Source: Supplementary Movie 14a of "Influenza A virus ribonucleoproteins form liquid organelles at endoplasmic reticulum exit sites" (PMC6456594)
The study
The authors film human A549 lung cells infected with influenza A virus and study the cytoplasmic puncta, called viral inclusions, where viral ribonucleoproteins (vRNPs: viral RNA, nucleoprotein and polymerase) gather. Here they test how these respond to changes in the cell's surroundings.

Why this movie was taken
It appears to be the pre-treatment half of a pair; 14b would follow the same cell after water is added (80% water, hypotonic shock). Its own description was not available, so this is inferred from the text and the matching movies. Cells were infected with PR8 virus encoding PA-GFP, a fluorescent polymerase subunit that labels vRNPs, shown in greyscale. One panel, one live cell, confocal imaging, about 10-16 h after infection (probably 16 h). No drug or water yet. The printed clock runs from 00:00 to 01:00, read as min:s; 31 frames, so about 2 s apart. Scale bar 10 µm.

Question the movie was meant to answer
How is the PA-GFP signal distributed, and how does it behave over one minute, before the medium is changed?

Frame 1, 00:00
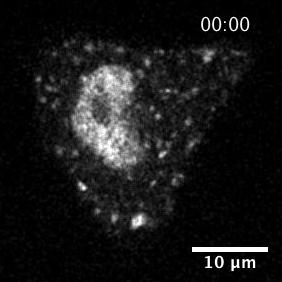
This A549 cell has become an influenza factory, split between two compartments. PA enters the nucleus and joins the other polymerase subunits, which transcribe and copy the eight viral RNA segments there; each segment, coated in nucleoprotein and carrying a polymerase, is a vRNP. From other work, new vRNPs leave through the CRM1 export pathway, bind Rab11a on recycling membranes and collect in viral inclusions, where the segments are thought to meet before reaching the plasma membrane for budding.

The cell is now well into infection, with both stages occupied. PA-GFP fills the nucleus, consistent with a polymerase pool still replicating or awaiting export, and is sparse in a rounded patch that is probably a nucleolus. Outside, vRNPs have gathered into scattered puncta, mostly under a micrometre, with a few larger ones toward the cell's edges, including one of 1–2 µm at its tapered end. The dim signal between them may be dispersed vRNPs, free PA or out-of-focus light; PA-GFP alone cannot separate these.

Adding water later would dilute the cytoplasm, testing whether inclusions depend on concentration, as liquid condensates should. This minute supplies the baseline; one frame cannot yet show whether they move, fuse or exchange material.

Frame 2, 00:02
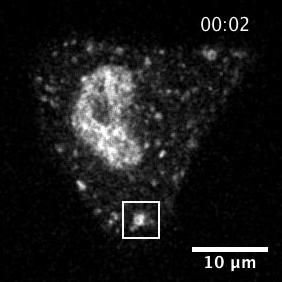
The inclusions are already changing shape within two seconds, while the nuclear polymerase pool stays put. The large inclusion at the tapered end, now boxed by the authors, has gone from a compact, slanted body to a rounder one with a dimmer lobe on the side facing the cell tip. The lobe could be material pulling away, a smaller inclusion arriving, or part of the same body tilting into the confocal plane; two time points cannot decide. Beside it, a single punctum now appears as a small cluster, and the large inclusion at the far upper corner looks rounder.

Such quick remodelling would suit a soft, deformable assembly. In other work, vRNPs ride on Rab11a vesicles and ER-associated membranes, so motors or membrane movements could be tugging on these bodies, with surface tension rounding them again. Not all are so mobile: the bright puncta beside the nucleus and at the cell's side barely shift, perhaps because they are tethered.

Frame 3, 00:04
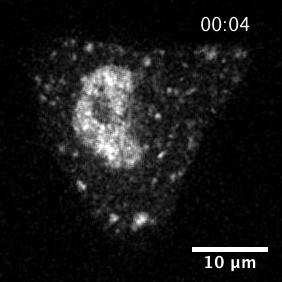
The inclusions at the cell's tapered end are still reshaping, and the change now leans toward coming together rather than apart. The large inclusion has broadened and slanted toward its dimmer lobe, which remains attached and less distinct from the main body. That weakens the idea that the lobe was being pulled off, and fits a neighbour joining or one lumpy body deforming. Beside it, the small cluster of puncta has become a single compact, roughly triangular spot. This could be vRNP assemblies coalescing, but they had looked like one punctum at the start, so units touching and separating, or tilting within the optical section, fit as well.

The elongated punctum beside the nucleus has thinned slightly yet kept its place, as has the one at the cell's side, consistent with local tethering. The rounding I noted at the far upper corner has not lasted; that inclusion looks irregular again. The nuclear polymerase pool is unchanged.

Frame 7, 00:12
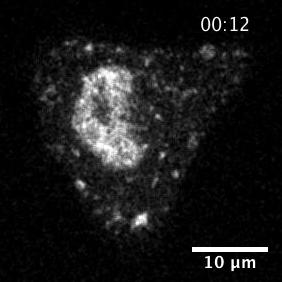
The inclusions keep exchanging shape and probably material over these eight seconds, and the clearest candidate for fusion lies near the cell's slanted side. Two neighbouring puncta about 1 µm apart draw into one elongated body by 00:08, then a compact, rounded spot that persists. The joint signal does not drop as they merge, which favours coalescence, as of liquid droplets, over one partner simply leaving the optical section; one plane cannot prove it.

At the far upper corner, the irregular inclusion has become a dimmer, nearly round disc about 2 µm across. Its peak has fallen by about a third since the start and its total signal by less, so much of its material has spread rather than vanished. Surface tension could round it, but defocus could also spread its signal. The small cluster at the tapered end has broken into faint specks, so the coalescence I suggested there did not last; its vRNPs separated or moved out of focus. The large inclusion beside it keeps an angular shape, perhaps pulled by membranes or motors.

The puncta near the nucleus flex but hold their places, and the nuclear polymerase pool is steady.

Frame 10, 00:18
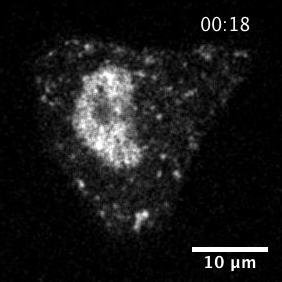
The inclusions are now being stretched as much as they round up. Over six seconds the large one at the tapered end lengthens from an angular block into a rod, then bends into a hooked, lumpy body nearly 3 µm long with a tail toward the cell tip. A free droplet would relax toward a sphere, so something probably pulls on it, perhaps motors or the attached Rab11a membranes; linked smaller assemblies shifting against one another would look similar.

The rounding I credited to surface tension at the far upper corner has not lasted: that disc flattens and breaks into an uneven patch, by deformation, dispersal or focus change.

Near the slanted side, a short streak of vRNPs moves about 1 µm toward the nucleus's level, roughly 0.2 µm/s, becoming more compact. In other work, most vRNP runs along microtubules average 0.75–2 µm/s (PMC3120830), so membrane drift or confined wandering fits better than a sustained motor run, although 2 s sampling could average a brief run with pauses. The compact spot beside it, my fusion candidate, persists, as do the nearly stationary puncta near the nucleus. The nuclear polymerase pool is steady.

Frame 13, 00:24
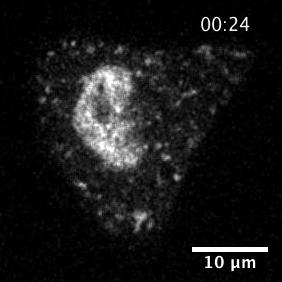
The vRNP assemblies are drawn out further, and the short streak I followed near the slanted side turns back. Between 00:20 and 00:24 it retreats about 1 µm toward the cell tip while thinning to a wisp, so its earlier advance was not sustained transport; confined wandering on a moving membrane fits better. Its brighter neighbour, the fusion candidate, stays compact.

The large inclusion at the tapered end keeps remodelling: its hook contracts into a block, then opens into a dimmer, forked body with a small oval unit beside it. This fits linked vRNP assemblies pulled in different directions, though true fission is unproven. In the broad cytoplasm beyond the nucleus's inner flank, a short streak extends into a thin, beaded line about 3 µm long, perhaps vRNPs strung along a membrane or microtubule. A compact punctum closer to the nucleus, steady until now, dims in place, and the far-corner patch is fainter too. Both could be dispersing or leaving the optical section, and without depth information their fading cannot be read as loss of vRNPs.

The nuclear polymerase pool is unchanged within frame-to-frame scatter, including along the inner flank, so these frames give no sign of a burst of export.

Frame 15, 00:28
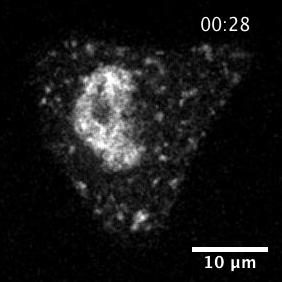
The inclusions are condensing again after being drawn out, so their stretching looks reversible. At the tapered end, the bright core of the forked body contracts over four seconds, from about 2.5 to 1.7 µm, and brightens into a compact block, with a smaller lobe still attached toward the tip. Linked vRNP assemblies pulled apart and then released would behave this way; the oval unit beside it fades, perhaps by merging or by leaving the optical section.

Between nucleus and tip, two neighbours trade states: the wisp gathers into a small, bright punctum, while its compact partner, the fusion candidate, elongates, shifts toward the tip and dims. Because they change in opposite directions, a focus shift affecting the whole cell is unlikely to explain both, and local forces are more plausible. Beyond the nucleus's inner flank, the thin line breaks into shorter pieces. The once-steady punctum closer to the nucleus, dim at 00:24, partly recovers as a soft spot; a body moving slightly through the section would do this, so its dimming was probably not disassembly.

The nuclear polymerase pool remains steady.

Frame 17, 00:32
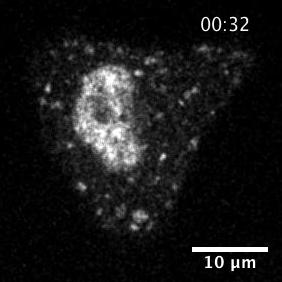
The large inclusion at the tapered end now appears to be dividing its material while its main part rounds up. At 00:30 the smaller lobe is still attached, but by 00:32 a dark gap separates it as a compact spot, leaving a softer oval body about 2 µm long. That is this movie's best fission candidate so far, and the rounding would suit a body released from tension, though a thin bridge could lie outside the optical section.

The earlier fusion candidate near the slanted side comes apart or leaves view. At 00:30 it is a faint patch, with a thin streak about 2 µm long running up beside the slanted edge, and by 00:32 only a small dim spot remains. Being drawn out along a membrane or microtubule would produce this, but so could tilting out of the section.

Beyond the nucleus's inner flank, the broken line has gathered into a row of small beads, as if vRNPs share one track or membrane. Along the cell edge on the nucleus's outer side, scattered vRNPs gather into one bright, compact punctum, with others just below. Another punctum brightens in place beside the nuclear edge; local gathering or movement into focus could explain it, and it does not show export. The nuclear pool itself is steady.

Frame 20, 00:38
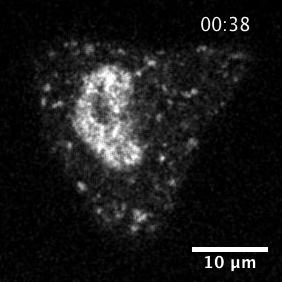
The large inclusion at the tapered end has not cleanly divided: its vRNP assemblies seem to touch and part repeatedly. The spot that looked cut off at 00:32 nearly rejoins the main body at 00:34, then sits apart again by 00:38, while the main body turns angular. The group's total signal is now about a quarter below its starting value, so part of it, perhaps a bridge, probably lies outside the section. This weakens my fission reading and favours linked units.

The fusion candidate near the slanted side, almost invisible at 00:34–00:36, is back as a compact spot by 00:38. Return so near the same place fits a body leaving and re-entering the section better than dispersal and regrowth.

Midway between nucleus and slanted side, one elongated punctum swings to a new angle by 00:36, then compacts almost in place, as a tethered, flexible assembly would. The bead row shortens into a curved body with one bright end, perhaps gathering along a shared membrane. Beside the nucleus's upper edge, a faint strand about 2 µm long joins two puncta at 00:38. It could be a vRNP-bearing membrane tubule, but it appears in one frame only.

The nuclear polymerase pool shows no loss.

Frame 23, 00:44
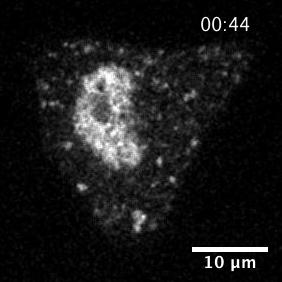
The large inclusion at the tapered end takes back the unit that had separated from it: by 00:40 the spot is drawn against the main body, at 00:42 it hangs on a narrow neck, and by 00:44 both form one lobed body almost 3 µm long. Much of the signal missing at 00:38 also returns, so material has re-entered the section as well. Reattachment without rounding supports linked vRNP assemblies, perhaps held by shared Rab11a membranes, over either clean fission or full liquid fusion.

The strand beside the nucleus's upper edge pulls back into a stub on the nuclear-edge punctum, leaving at most a faint trace toward its neighbour by 00:44. Puncta near the slanted side compact almost in place, as tethered bodies would. Landmarks elsewhere are lost: the punctum off the nucleus's inner flank drops away at 00:40, and the bright one at the cell edge on the nucleus's outer side fades by 00:44, while its neighbours line up in a short row.

PA-GFP along the nucleus's inner flank is slightly higher than in the first half-minute, while the cytoplasm next to it is not brighter. A very small movement of the nucleus through the section would do this without any change in export.

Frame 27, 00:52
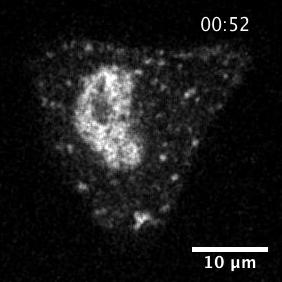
The vRNP assemblies at the tapered end now keep changing shape without coming apart. The large inclusion stays in one piece for all eight seconds: its lobes slant into a rod, gather into a head with a tail by 00:48, then branch, with an arm toward the slanted side by 00:52. The reattachment at 00:44 has therefore held, but without rounding, so the body still looks pulled or internally linked rather than freely relaxing.

Beside the nucleus's upper edge, the strand lengthens again at 00:46 and nearly reaches its neighbour at 00:48, then shrinks to a punctum. Its reappearance in the same place suggests a lasting membrane or track that loads vRNPs intermittently or shifts through the section. Puncta also line the upper cell edge toward the far corner, perhaps on membrane near the cortex. At the cell edge on the nucleus's outer side, the punctum that shone half-way through the minute is gone, and only the row beside it remains.

The nucleus keeps its nucleolus-like gap and the smaller one near its upper pole, both present since the start, and shows no evident export.

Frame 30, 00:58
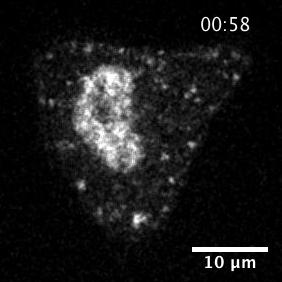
The large inclusion at the tapered end pulls its material back in, the second clear swing from drawn-out to compact. It is still forked at 00:54, then becomes a block by 00:56 and a bright body with a smaller attached lobe by 00:58, its bright core shortening from about 2.5 to 1.8 µm. It again stops short of a sphere, so some tension or internal linkage probably remains.

Smaller assemblies loosen meanwhile. The elongated punctum between nucleus and far upper corner opens into two touching spots, and the steady one between the nucleus's lower end and the slanted side turns dim and lumpy at 00:58. Separation of linked vRNP units would explain both, but the second rests on one frame. A bright punctum near the far corner may have moved into the section.

The nucleus keeps its outline and gaps, without evident export. Through nearly a minute, vRNPs rearrange locally in seconds while many landmark inclusions stay near their places, but the baseline drifts: somewhat fewer distinct puncta remain in view, and the dim signal between them has not risen. Slow movement out of the section would explain that better than dissolving.

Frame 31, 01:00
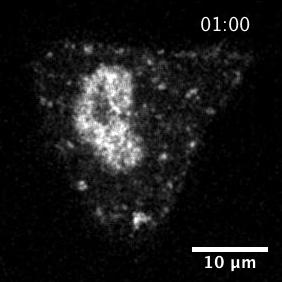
The smaller vRNP assemblies that had loosened draw back together within two seconds, so their separation was not lasting fission. The two touching spots between nucleus and far upper corner rejoin into one elongated body, and the inclusion between the nucleus's lower end and the slanted side, dim and lumpy at 00:58, is bright and compact again in the same place. That suits linked, probably tethered units, though brief focus changes could add to it.

The large inclusion at the tapered end barely changes: it keeps a compact core just under 2 µm long and its side arm, so the contraction holds for this step. The bright punctum near the far corner dims and stretches slightly, by deformation or by leaving the section.

The nuclear polymerase pool is unchanged, without evident export. The minute ends with vRNPs still in discrete puncta, about four for every five seen at the start, and no general coarsening. Because the dim signal has not risen to match, the missing ones have probably mostly left the section. That slow drift, together with the fluctuating local shapes, is the reference for any later dilution.

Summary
Influenza builds its vRNPs in the nucleus. From other work, exported vRNPs bind Rab11a membranes and gather in viral inclusions, where genome segments probably meet before budding. PA-GFP shows both ends of this route: a polymerase-filled nucleus with a nucleolus-like gap, and many discrete cytoplasmic puncta.

The inclusions never settled into fixed shapes. At the tapered end, the largest one hooked by 00:18, forked by 00:24, contracted by 00:28, and seemed to shed a unit at 00:32 that rejoined by 00:44. It branched by 00:52 and was compact again at 00:58–01:00. It rarely approached a sphere, so it is probably a set of linked vRNP assemblies pulled by membranes or motors. Its total signal dipped by about a quarter at 00:36–00:38 and largely recovered, so part of it moved out of the section and back. Near the slanted side, two puncta became one by 00:12, the best fusion candidate; the product was drawn out and nearly vanished at 00:30–00:36, then returned. Several other puncta held their places, as if tethered. The nuclear pool stayed constant in total; its inner flank rose slightly in the second half, probably through a very small movement in the section.

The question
The movie answers this partly. PA-GFP clearly occupies the nucleus and scattered puncta, mostly submicrometre, with a dim signal between them (00:00, 01:00). Many landmark inclusions keep their neighbourhoods while their shapes change within seconds (00:12, 00:28, 00:44, 01:00), but some are lost from view, including the far-corner inclusion and one off the nucleus's inner flank. Detectable puncta decline by about a fifth, from roughly 38 to 31, without a rise in the dim signal. The baseline is usable, but it drifts.

The movie does not settle whether the inclusions are liquid: fusion and fission were ambiguous in a single optical section at 2 s intervals, and internal exchange was not measured. PA-GFP alone cannot separate free PA from dispersed vRNPs in the dim signal. Sensitivity to dilution is untested here. The companion movie 14b, of what looks like the same cell, starts with about 10 detectable puncta and has none at 01:18, far beyond this drift, though any gap or refocusing between the films is unknown.

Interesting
1. The large tapered-end inclusion opens and contracts repeatedly (00:18–00:32, 00:52–00:58), its bright core shortening from about 2.5 to 1.7–1.8 µm each time. Forces may stretch linked vRNP assemblies, perhaps helping segments meet. I am confident of the shape changes, unsure of the cause, because it also moves through the section. Fast volumetric imaging with Rab11a and ER markers, with and without nocodazole or a dynein inhibitor, would test it.

2. The far-corner inclusion becomes a round disc of about 2 µm at 00:12, then loses about half or more of its starting signal by about 00:30, and leaves only faint streaks at 01:00, while the nucleus does not dim. It may disperse or release vRNPs near the cell edge. Confidence is low, because it could leave focus. Volumetric imaging of total signal with a plasma-membrane marker would distinguish these.

3. A strand beside the nucleus's upper edge joins two puncta at 00:38, shortens by 00:40, and lengthens again at 00:46–00:48. It could be a membrane tubule or microtubule carrying vRNPs intermittently. My confidence is low to moderate. Simultaneous imaging of Rab11a, ER and tubulin would identify the track.

